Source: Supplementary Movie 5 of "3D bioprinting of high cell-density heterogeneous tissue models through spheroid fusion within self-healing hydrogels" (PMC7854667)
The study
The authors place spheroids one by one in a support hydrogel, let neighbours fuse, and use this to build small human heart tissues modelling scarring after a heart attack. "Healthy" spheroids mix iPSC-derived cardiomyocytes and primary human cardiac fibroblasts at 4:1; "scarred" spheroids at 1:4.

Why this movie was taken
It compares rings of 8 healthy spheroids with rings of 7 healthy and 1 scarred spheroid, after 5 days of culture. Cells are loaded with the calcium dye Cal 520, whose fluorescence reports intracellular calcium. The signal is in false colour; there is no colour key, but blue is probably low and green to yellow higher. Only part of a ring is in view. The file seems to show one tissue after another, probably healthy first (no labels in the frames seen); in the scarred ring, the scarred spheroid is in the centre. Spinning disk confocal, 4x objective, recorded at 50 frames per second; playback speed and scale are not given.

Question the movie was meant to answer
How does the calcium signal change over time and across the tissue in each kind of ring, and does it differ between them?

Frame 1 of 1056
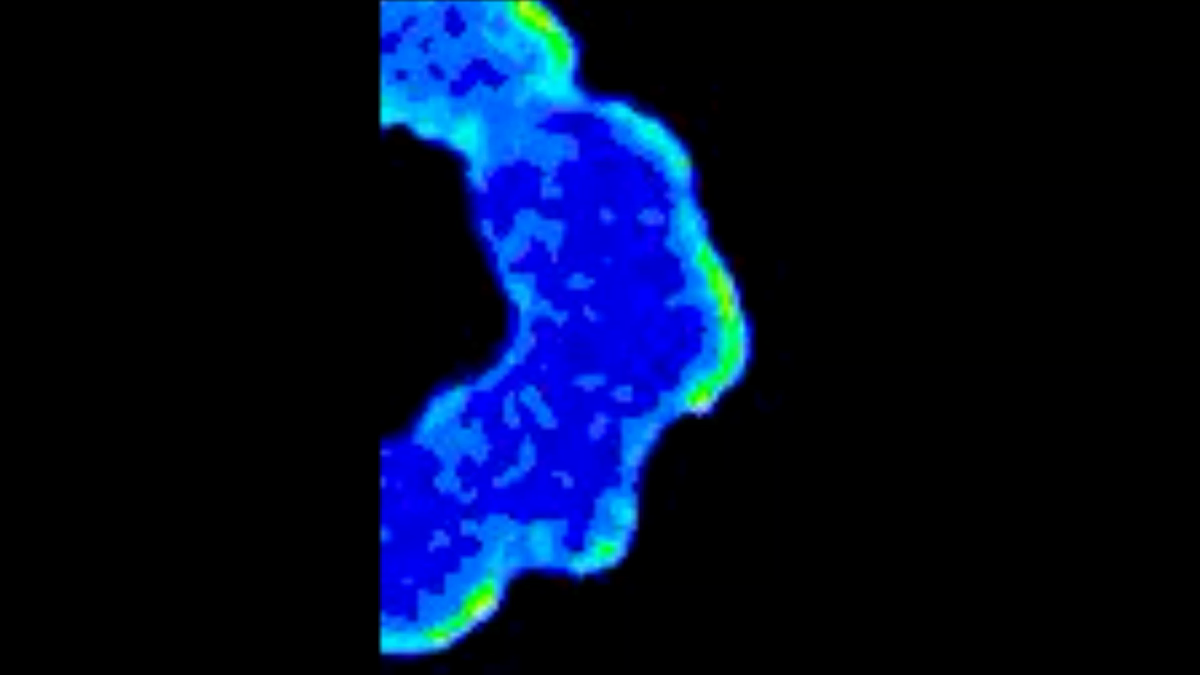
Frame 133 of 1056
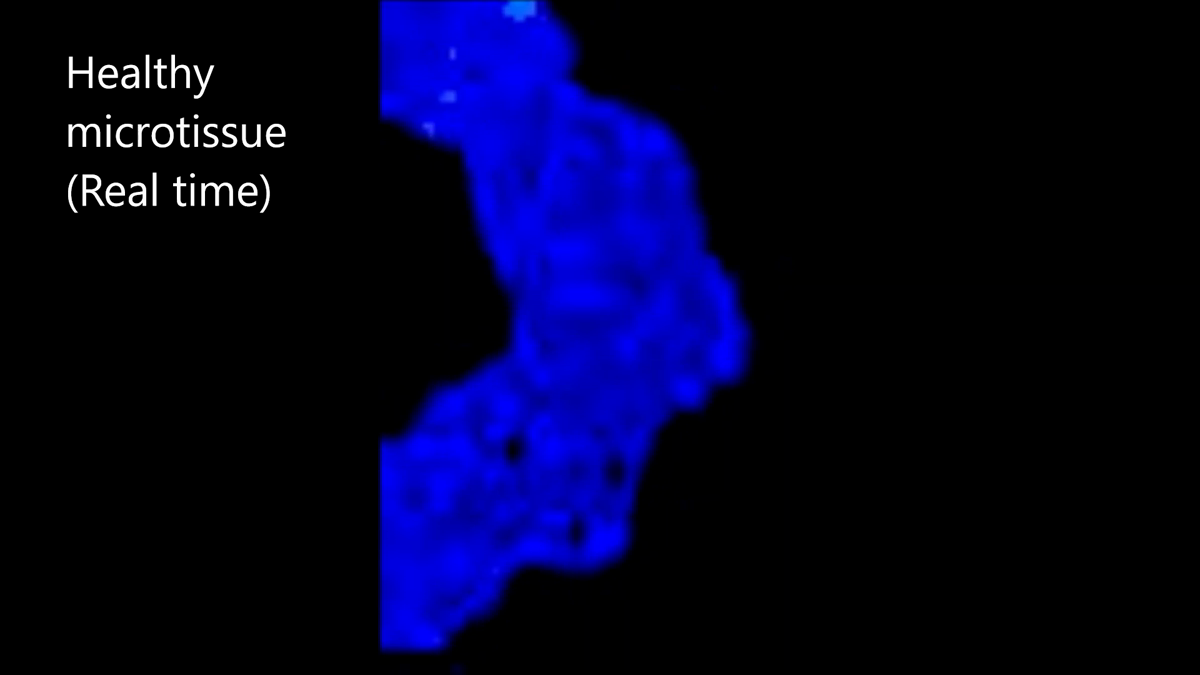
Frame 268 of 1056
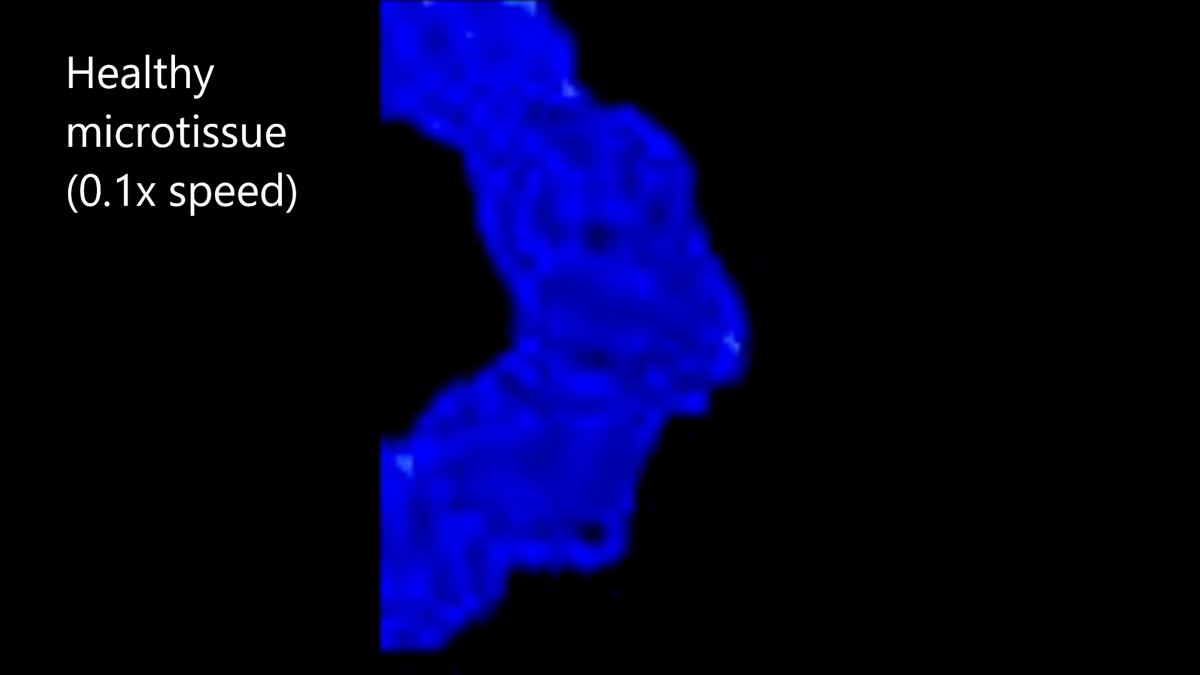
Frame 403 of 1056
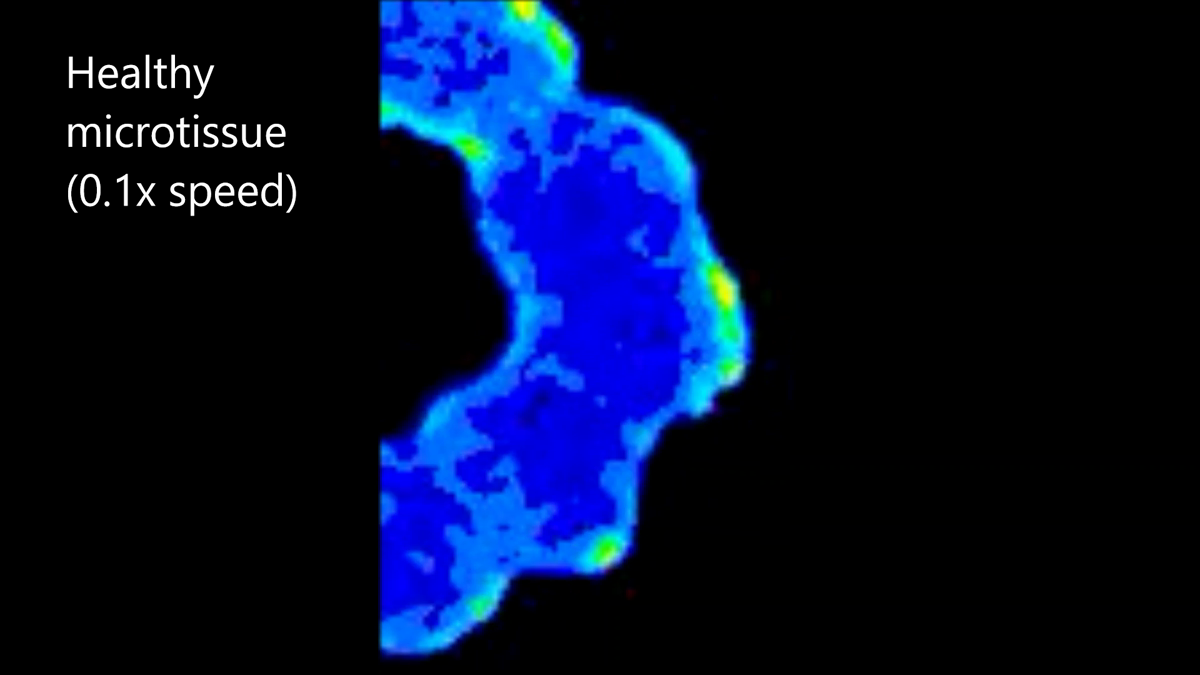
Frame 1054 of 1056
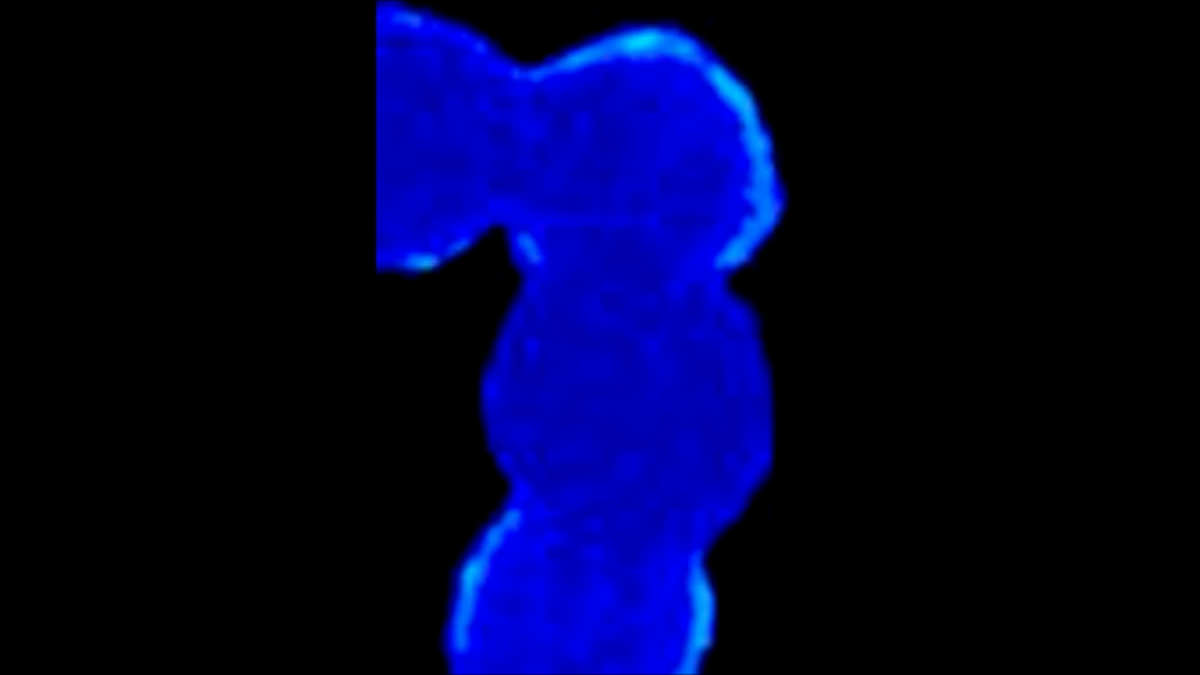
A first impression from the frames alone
Bands of raised calcium cross the tissue at two fusion necks, between quiet cores. Seen: at frames 151, 403 and 422 a band of raised Cal 520 runs from the inner rim to the outer notch between the lower and lowest spheroids, with lower signal in the cores on either side. A similar band lies at the neck below the uppermost spheroid at frames 392 to 422. It is at most patchy at the middle-lower neck. Inference: these may be former spheroid surfaces, buried by fusion but still carrying the active surface phenotype, and could serve as cross-links between inner and outer rims. The necks may instead simply be thinner, or take up more dye.

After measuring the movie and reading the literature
Brighter calcium seams where some heart spheroids fused
In two rings made of fused heart-cell balls, three of the four clear joins between healthy balls brighten more with each beat than the tissue on either side, and neither of the two joins with a scar-like ball does; whether the seams hold livelier cells or are only shallower, better-stained or better-seen tissue is untested.

The deciding tests are missing. There is no z-stack, raw intensity or cell label here, so the cause of the bands is untested. What can be said is where they are.

Each ring is a chain of fused heart-cell spheroids whose rim brightens strongly with every beat while the interior brightens less. Three of four clear healthy-healthy joins carry extra signal across the tissue; neither of two healthy-scar joins does. This comes from two rings and five beats. A shallow notch leaves open a fifth healthy join, without a band.

In the healthy ring the upper and lower seams rose 1.2-1.3 levels against 0.73 in tissue equally far from the edge, and the mid-lower join showed no excess. Cross-sections slid along the ring peaked at those two seams in all three beats. Slow motion adds nothing, because it replays beat two. The scarred ring gives a repeat the first reader missed: its healthy-healthy seam reaches 1.29 in both beats against 0.82-0.93 alongside.

Two readings remain. An isolated healthy spheroid already has a bright rim and dim core, so a seam could be two such shells pressed together. Or the seam could be shallower, better-stained tissue seen through a low-aperture lens; dye was loaded into the fused microtissues.

Evidence cuts both ways. In-plane width does not sort the joins: half-widths of about 19, 25 and 30 pixels have bands and 29 has none. An earlier width argument of mine measured off the midline and is withdrawn. A crude depth model fits one join and overpredicts three. Rest is slightly raised at one seam, which fits dye, and lowered at another, which does not.

Several results count against buried shells. One healthy join lacks a band. Healthy faces against scar should keep half a shell, yet one shows none and the other a weak shoulder. In the decay the scarred-ring seam barely exceeds its neighbour, so its sharp line is partly a colour-step effect. Two later rings in Fig. 6c show no clear seam by eye. Nothing supports the cross-link idea, since seam, rim and core rise together.

The paper prints a seam in Fig. 5c, but the text and maps examined do not describe it. The nearest other paper opened, PMC5929561, maps conduction across fibroblast spheroids and, in the passages read, reports no such amplitude band. What is left as new is the measured pattern, not a mechanism.

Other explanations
(a) Buried active surface layer (first reader), about 30%. For: an isolated healthy spheroid has a bright rim and dim core before fusion (Movie 3); the bands join the rims at the notches; excess over matched tissue persists to mid-neck in the scarred ring (1.26, 1.13, 1.02 vs 0.98, 0.84, 0.78). Against: 1 of 4 healthy necks has no band. A healthy face against scar should keep half a band: the top face has none (0.85-0.89 vs 0.82-0.86) and the bottom one only a weak shoulder (0.70-0.73 vs 0.62-0.68). The seam nearly vanishes in the decay. 0 of 2 day-9 rings show one by eye. Untested by section or label.

(b) Seams as conducting cross-links, under 5%. Seam, rim and core of a given region rise together within the frame spacing; no lead or route is shown.

(c) Cell composition at the seam, about 12%. Fig. 5a shows vimentin-rich streaks near one healthy neck, by eye, another ring; more fibroblasts would be expected to lower the signal.

(d) Blur from the flanking rims, about 5%. Equal-distance pixels elsewhere are dimmer, and the mid-lower neck, as narrow as the lower one, has no band.

(e) Compression or colour steps alone, under 3%: placement repeats across beats, though colour steps shape the width.

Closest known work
PMC7854667 (source, opened): same tissue, apparently the same recording; prints frames containing the seam but does not describe or measure it in the passages read.

PMC5929561 (nearest other paper; opened at selected passages): fused cardiac spheroids with optical mapping. Same: function across fusion planes. Different: it concerns action potentials and delay across fibroblast spheroids; the passages read give no amplitude band at same-type seams.

PMC9901774 (opened with depth and core search words): unfused cardiac microtissues; the passage returned was irrelevant.

PMC7796078 (not opened; abstract opening): limited light penetration in spheroid imaging, which supports the imaging rival.

PMC13579038, PMC8596109 (not opened; abstract openings): boundaries in fused cartilage spheroids, no calcium mentioned there.

Left as new: only the measured amplitude pattern, 3 of 4 healthy-healthy necks and 0 of 2 healthy-scar necks. Eight searches found no report of it; they cover titles and abstracts only.

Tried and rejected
- Slow motion as an independent repeat: rejected, it replays beat 2.
- Noise alone: rejected by repeat across beats.
- Distance to the 2D edge alone: rejected.
- My own first width argument (mid-lower neck narrowest at 23 px): withdrawn. That line ran off the midline; the half-width there is about 29 px. The no-band neck is as wide as the lower neck that has a band.
- Sphere-depth model: fits 1 of 4 necks; too crude to exclude thickness.
- Rest map as dye normalisation: underpowered, and the two rings disagree.
- Half-band on healthy faces against scar: 0 of 2 clear, 1 weak shoulder.
- Persistence in decay: scarred-ring seam hardly stands out.
- Onset order: no lead of seam over rim or core.
- Movie 4: no usable thickness for these tissues.

